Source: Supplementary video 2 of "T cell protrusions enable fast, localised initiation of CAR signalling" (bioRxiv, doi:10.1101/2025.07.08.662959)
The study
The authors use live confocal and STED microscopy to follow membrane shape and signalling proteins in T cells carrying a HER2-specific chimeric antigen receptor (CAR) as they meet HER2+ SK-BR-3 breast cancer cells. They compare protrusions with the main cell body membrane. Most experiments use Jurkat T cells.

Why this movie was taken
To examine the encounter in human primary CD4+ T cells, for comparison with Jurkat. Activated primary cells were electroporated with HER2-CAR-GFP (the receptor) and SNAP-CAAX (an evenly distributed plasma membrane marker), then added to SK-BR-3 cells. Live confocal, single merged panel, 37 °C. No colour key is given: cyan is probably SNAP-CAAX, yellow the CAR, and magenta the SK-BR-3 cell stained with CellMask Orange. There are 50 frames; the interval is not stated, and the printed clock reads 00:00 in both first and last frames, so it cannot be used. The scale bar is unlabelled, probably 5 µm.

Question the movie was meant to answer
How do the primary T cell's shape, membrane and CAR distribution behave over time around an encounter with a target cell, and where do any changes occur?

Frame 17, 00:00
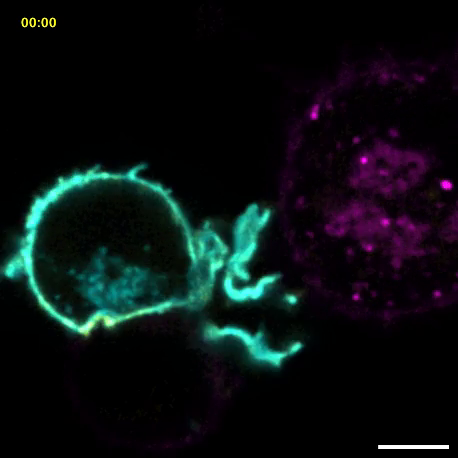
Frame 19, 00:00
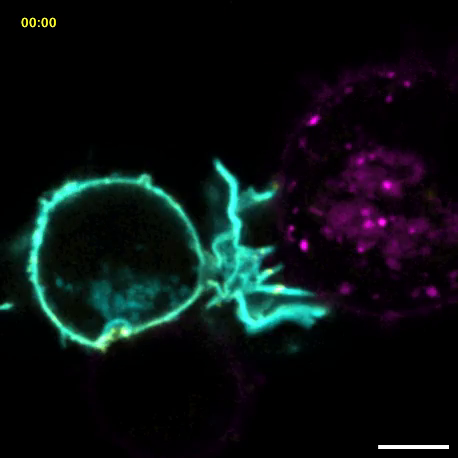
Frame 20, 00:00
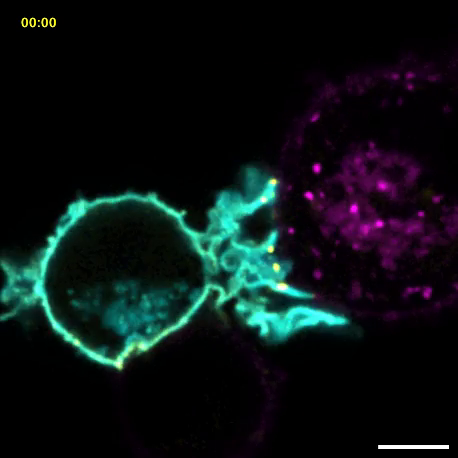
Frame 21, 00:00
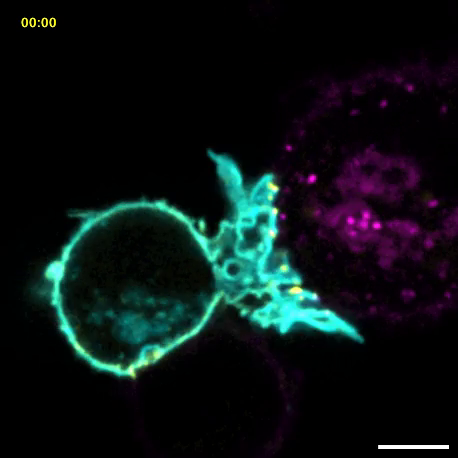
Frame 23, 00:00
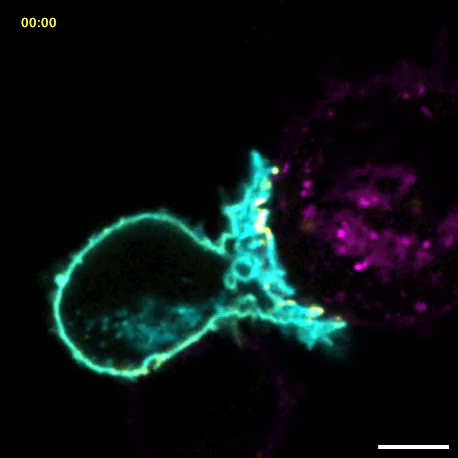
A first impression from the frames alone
CAR clusters first on protrusions that touch the target, before the cell body arrives. Seen: compact CAR spots appear and brighten on finger and branch ends along the SK-BR-3 edge, while body membrane a few micrometres behind shows no similar build-up and neighbouring protrusion membrane stays SNAP-CAAX-dominated. Known: bound receptors can be trapped at close contacts. Inference: in this primary CD4+ cell the protrusions are the first sites of antigen-driven CAR clustering, and the broad interface inherits some of these clusters. Local enrichment relative to SNAP-CAAX argues against folding alone.

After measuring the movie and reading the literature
CAR spots form first on protrusions touching target
When one human primary CAR T cell meets a breast cancer cell, its engineered receptor gathers into bright spots on the protrusions that touch the target while the round cell body is still micrometres away, as the authors already report for this very cell; a separate receptor-rich patch was already present on the cell body where it faces a faint neighbouring cell.

A primary CD4+ CAR T cell probes a HER2+ SK-BR-3 cell with fingers and blades while its round body stays behind a neck. Three things the full claim needs cannot be tested here: antigen dependence (no HER2-negative target or non-binding receptor), earlier contact out of plane, and inheritance of spots by the broad interface.

What is seen, in one cell and one plane, is the order. CAR was measured over the CAAX membrane signal, relative to the rear body. The first target-side spot is in frame 18, one frame earlier than stated, at 6.3 times the rear ratio; counts then run 2, 5, 9, 8, 12 through frame 23. In seven of eight threshold settings no spot precedes it; the loosest finds one in frame 16. In frames 18-20 the front body is flat (1.00-1.07) and 55-66 pixels away. Non-contacting protrusions stay below the body ratio, so folding cannot explain the spots. The rise is confined to spots: the median of contacting protrusion membrane is hardly raised. Front-body values after frame 20 are unusable.

One part fails. The lower body already holds a CAR-rich patch (median 1.57-1.75 times the rear in frames 14-19). It faces a faint round cell. Fitting that cell from magenta alone, high-CAR pixels lie at its outline more than twice as often as expected in 32 of 35 frames, and not in frames 12, 17 and 37. So protrusions are the first SK-BR-3-facing sites, not the first CAR concentration on this cell. The neighbour's identity and the patch's cause are unknown.

By eye, three of four scorable movies, all Jurkat, agree: video 1, video 5 and, with a truncated receptor, video 9. Video 3 goes the other way: target projections trigger clusters on the body. My automated measure was too coarse to confirm video 1 early.

None of this is new. Supplementary Fig. 5 shows this very cell, its first arrowed cluster 45 s after contact, matching frame 18 at 15 s per frame. Fig. 2 quantifies it in Jurkat: higher CAR enrichment at protrusion contacts (n = 49, P = 0.0094), rising by 4 s rather than 30 s. The EMBO J version repeats it, and TCR work on microvillar contacts gives the principle. Only the incidental body patch, a single unexplained case, lies outside the text I read. The finding is real but is the paper's own headline.

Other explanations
Not mutually exclusive, so chances do not sum to one.
1) Folding or overlap of membrane: cannot alone raise CAR/CAAX; ruffled non-contacting protrusions stay at 0.53-0.84. About 3%.
2) Magenta bleed into red: spots have R and G both high; bleed raises R and B, not G. About 2%.
3) Earlier body contact out of plane: untested; long neck and flat front body in frames 18-20 argue against. About 5-10%.
4) Display scaling or saturation: changes size, not order.
5) Geometry only (protrusions cluster first because they arrive first): cannot be separated from a special property of protrusions in this movie; the paper's contact-aligned curves (4 s versus 30 s, Fig. 2E) are the evidence for the latter.
6) Body patch: pre-existing polarised CAR, T-T contact, tonic clustering, or HER2 carried to the neighbour; cannot tell.

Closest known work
PMC13187322 (opened, passages; EMBO J version): same cell, Fig. EV5, Movie EV2, same conclusion. This is the nearest known paper; for the target-side finding nothing is left as new. The preprint (listed as PMC12265740; opened by DOI): identical. PMC10036606 (opened, passages): microvillar close contacts accumulate pMHC and ZAP70; same principle, but TCR on supported bilayers rather than CAR on live targets. Openings only, not opened: PMC8222282 (CD45 pre-excluded from microvillus tips), PMC5821895 (TCR-CD45 segregation in engaged microvilli), PMC10415375 and PMC10156745 (antigen-independent CAR clustering, possible background for the body patch, not shown at a T-T contact).

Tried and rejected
Body segmentation in a check failed in frames 3, 5, 9, 10, 15 and merged protrusions with body; replaced by a check, still unreliable for the front body after frame 20. First ring fit gave frame-dependent results, including 0 overlap in frames 2, 4-8, 11, 23, and 0.08-0.23 in 9, 14, 15, 25, 35; my first draft quoted only its better frames (79-100%), which was selective. It is replaced by the all-frame fit of a check, though this fit also has poor frames. Colour unmixing of videos 1, 3, 9 is too coarse for video 1's dim CAR; in video 9 intracellular CAR contaminates its ratios. One-to-one spot tracking was not feasible at 15 s. No antigen control could be run.

